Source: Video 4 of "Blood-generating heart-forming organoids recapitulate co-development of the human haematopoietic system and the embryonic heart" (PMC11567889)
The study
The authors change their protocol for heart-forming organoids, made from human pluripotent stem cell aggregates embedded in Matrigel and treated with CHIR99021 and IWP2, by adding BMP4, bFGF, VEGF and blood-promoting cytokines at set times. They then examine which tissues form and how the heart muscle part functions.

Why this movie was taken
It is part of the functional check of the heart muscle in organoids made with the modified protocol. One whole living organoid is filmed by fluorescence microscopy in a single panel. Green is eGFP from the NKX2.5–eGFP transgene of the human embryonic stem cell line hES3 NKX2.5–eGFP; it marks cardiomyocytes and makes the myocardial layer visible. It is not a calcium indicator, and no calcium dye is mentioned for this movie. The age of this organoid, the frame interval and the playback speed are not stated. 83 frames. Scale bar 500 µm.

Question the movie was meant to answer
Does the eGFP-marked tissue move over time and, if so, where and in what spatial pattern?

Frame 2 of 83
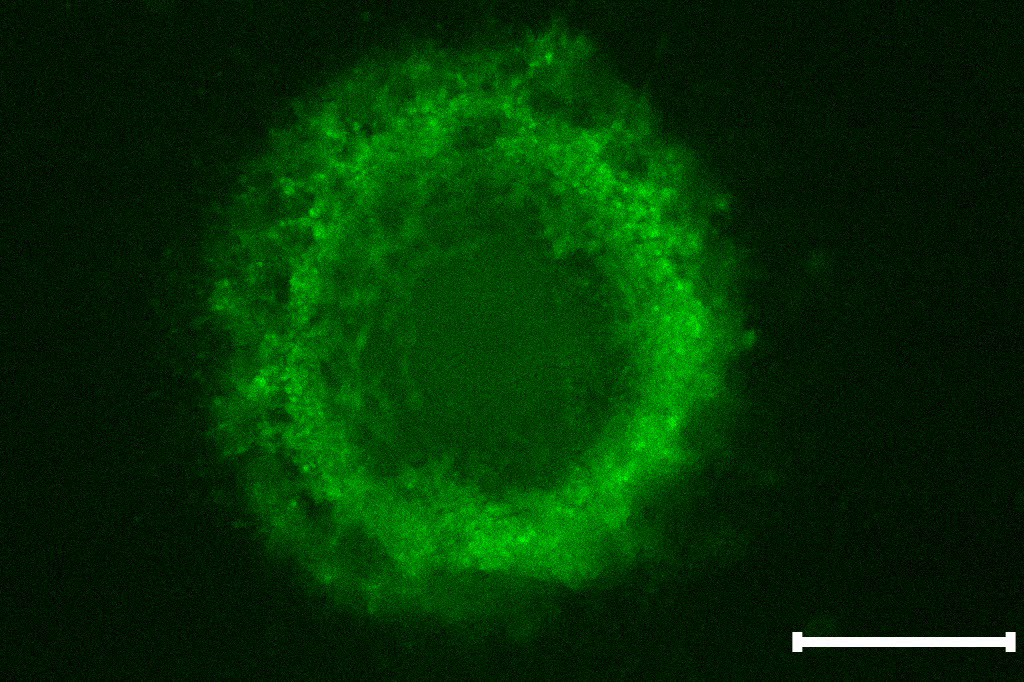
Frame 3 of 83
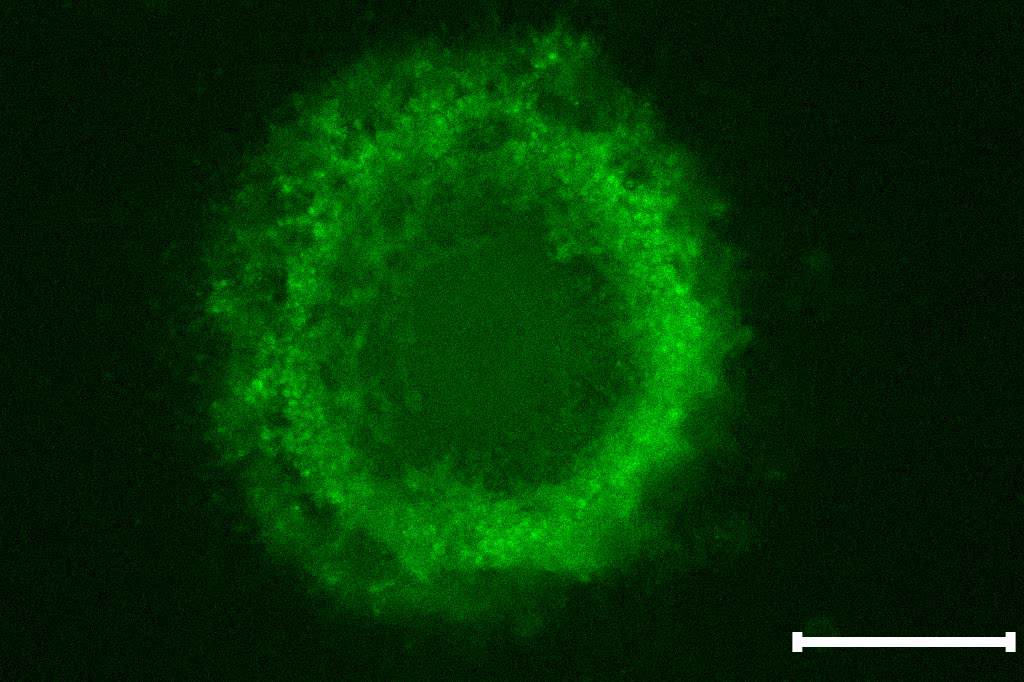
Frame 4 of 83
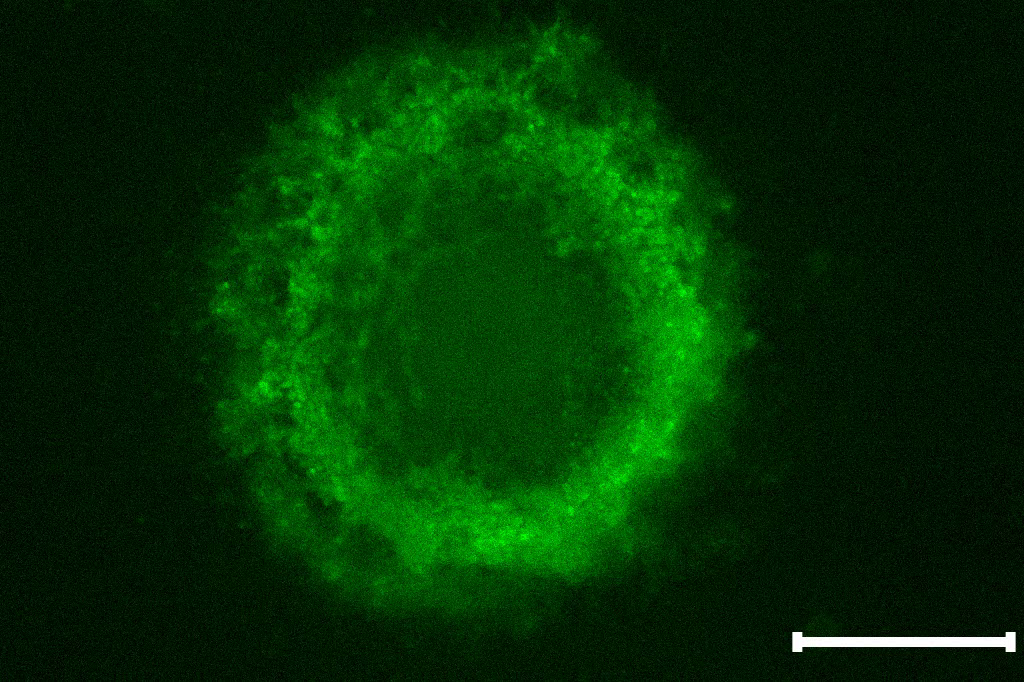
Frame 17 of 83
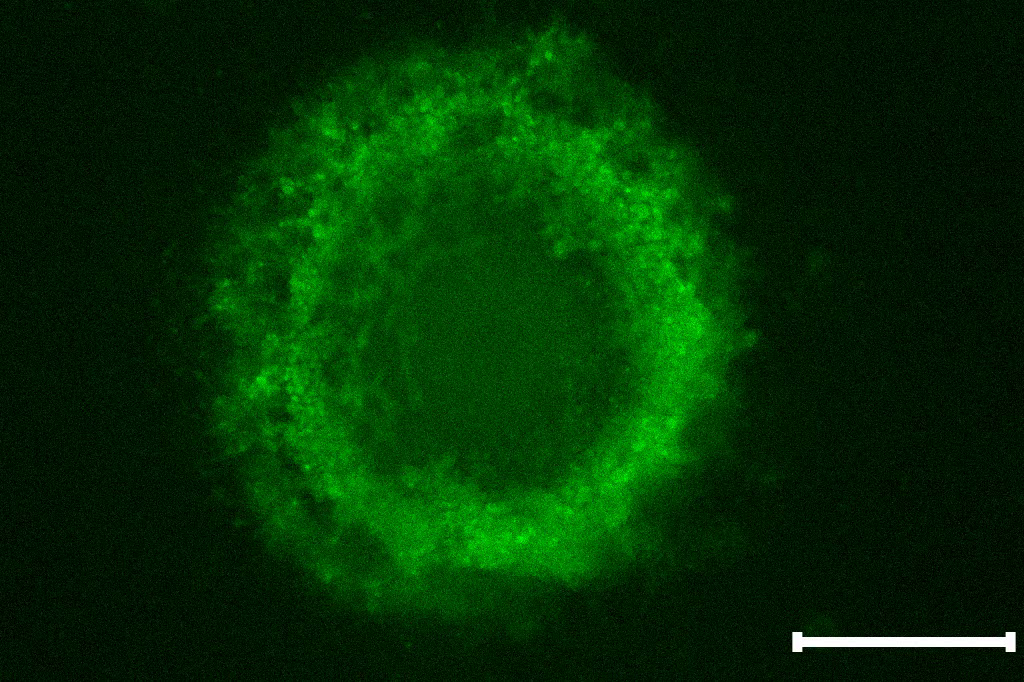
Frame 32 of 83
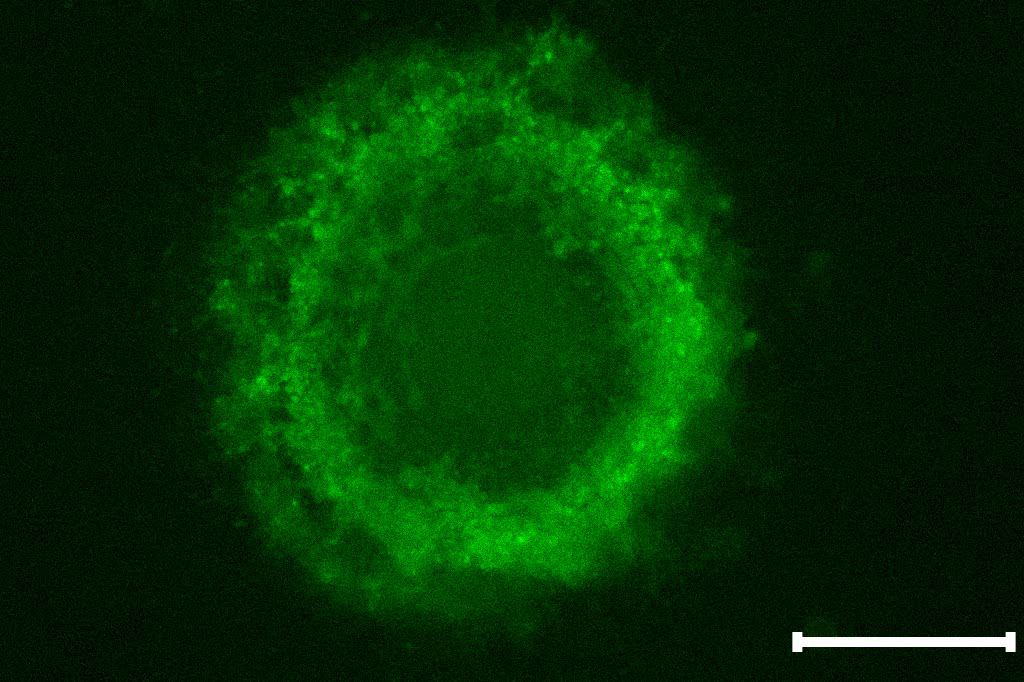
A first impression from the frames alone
Mesh shortens about half as much as the band and nearly all at once. Seen: the mesh changes length by about 3-4% per cycle against about 7% in the band, and it narrows with tissue entering from both sides. Inference: the mesh may be excited but sparse, disorganised or tethered, or may not be excited and simply be compressed as the band recoils. This decides whether excitation closes the loop. If it conducts slowly, it could also be the weak link that permits one-way re-entry.

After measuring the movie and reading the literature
Sparse side of beating ring shortens less
In one ring-shaped heart organoid the thin, mesh-like side changes length a bit less than half as much as the dense side on every beat measured, but with only three frames per beat the movie cannot show whether that side moves all at once, contracts weakly or is simply moved by its neighbours.

The movie has no calcium or voltage signal, and only three frames per beat. So it cannot test the reader's main question, whether the mesh-like left side is excited or merely pushed.

What can be seen is a difference in amplitude. In 24 of 24 cycles tracked separately, the mesh arc changed length less (3.4%) than the dense right (8.2%) and bottom (7.1%), a ratio of 0.42-0.48. All seven mesh sectors lie below all twelve dense sectors. A known uniform strain added to these images was recovered in the mesh as well as elsewhere, and still images gave almost none. Tissue enters the mesh from both sides.

Several measurements limit this. The top arc, outside the mesh, moves just as little (3.2%), although part of it is brighter. The apparent link between brightness and strain is weak once neighbouring sectors are allowed for (0.10), and absent in Video 6, the other eGFP movie. Low strain is therefore real on the left but not unique to it, and sparseness as its cause is unproven.

The claim that the mesh moves nearly all at once carries no weight. The dense right looks equally simultaneous, and a sharp steady wave sampled three times per beat would look similar.

Excited or passive? The whole ring hardly changes length, so the mesh must shorten when the band relaxes, whichever is true. The ring is longest just when the mesh is shortest, in 24 of 24 cycles, which favours little active force. In Video 6, arcs stretch 2-3% while others contract, so imposed strain of nearly this size is plausible. On the other side, calcium in one other organoid, Video 3, rises locally as strongly on its strand-and-hole left side as on the right, and progresses across it. But that side is not clearly sparser by my measures and its pooled signal is lower. Video 3 shows two fronts meeting, with pauses, so it does not support a one-way loop.

I lean, at about even odds, towards a mesh that is excited but weak and largely moved by its neighbours. That is inference for this one organoid only.

The source paper names circular beating and plots beat rate; I found no regional strain in the text read or in the seven figures opened. Closed-loop waves in human muscle rings and stretch of one wall segment after early shortening are known. What remains is a modest, unplotted difference. A faster movie with calcium dye, with and without myosin inhibition, would decide.

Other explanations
(1) Mesh unexcited and passive, about 30%. For: ring longest at mesh shortening, 24/24 cycles; Video 6 arcs at 100-200 deg stretch 2-3% without shortening while others shorten 3-6%, so neighbours may impose nearly this strain (excitation of those arcs unknown). Against: Video 3's left side is excited, in a different organoid. A band wave followed by passive recoil would also give the three-class phase pattern, so phase winding does not prove a closed loop.
(2) Geometry or tethering (tilt of a domed surface, local stiffness) lowers apparent strain on left and top, about 20%. For: the top arc is equally low. Against: nothing measured; single-view movie.
(3) Tracking failure as cause of the deficit: mostly excluded by recovery and null tests. Missed peaks could reduce a sinusoid's range by at most about 13% (calculation); a sharper pulse could lose more, notably at 150-165 deg where the phase lies between samples.
(4) Weak link permitting one-way re-entry: not supported and not testable here. In Video 3 two fronts spread from the right and meet near 200-220 deg, with pauses between beats.
(5) Sampling as cause of the apparent simultaneity: sufficient to produce it, so simultaneity carries no weight either way.

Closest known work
Nearest opened: PMC7070090 (passages): re-entrant calcium waves in human muscle rings at about 2-4 Hz and about 2 cm/s; it shows excitation, which is missing here, and no sparse low-strain segment in the passages read. What is left as new: the unplotted amplitude difference in one self-organised organoid.
PMC8192303 (opened, passages): original organoid paper; circular beating typical; no regional strain found.
PMC6946709 (opened, passages): atrial rings with single circular re-entry by optical mapping; no active/passive strain separation found.
PMC10716988 (opened, passages): early wall shortening followed by rebound stretch in hearts with activation delay; similar mechanical principle, different system.
PMC12488953 (opened, passages): myocardial layer as a network of cardiomyocytes; structure only.
PMC11888419 (title and opening only, not opened): spatially uneven engineered tissue modelling infarct.

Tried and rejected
Equivalent-time reconstruction: drift too small. Brightness as cause of low strain: rho 0.68, but shift test 0.10 and no link in Video 6. Phase winding as proof of a loop: a band wave plus recoil gives the same, and direction assumes no aliasing. Opposition of mesh and band as proof of passivity: near-constant ring length forces it. Decimating Video 3 to three frames: uninformative, results changed with offset. Videos 1 and 5 as mesh controls: calcium rises round most of the ring, spread too fast and no matching split. Literature searches for regional strain or rotating waves in cardiac organoids gave no direct match.

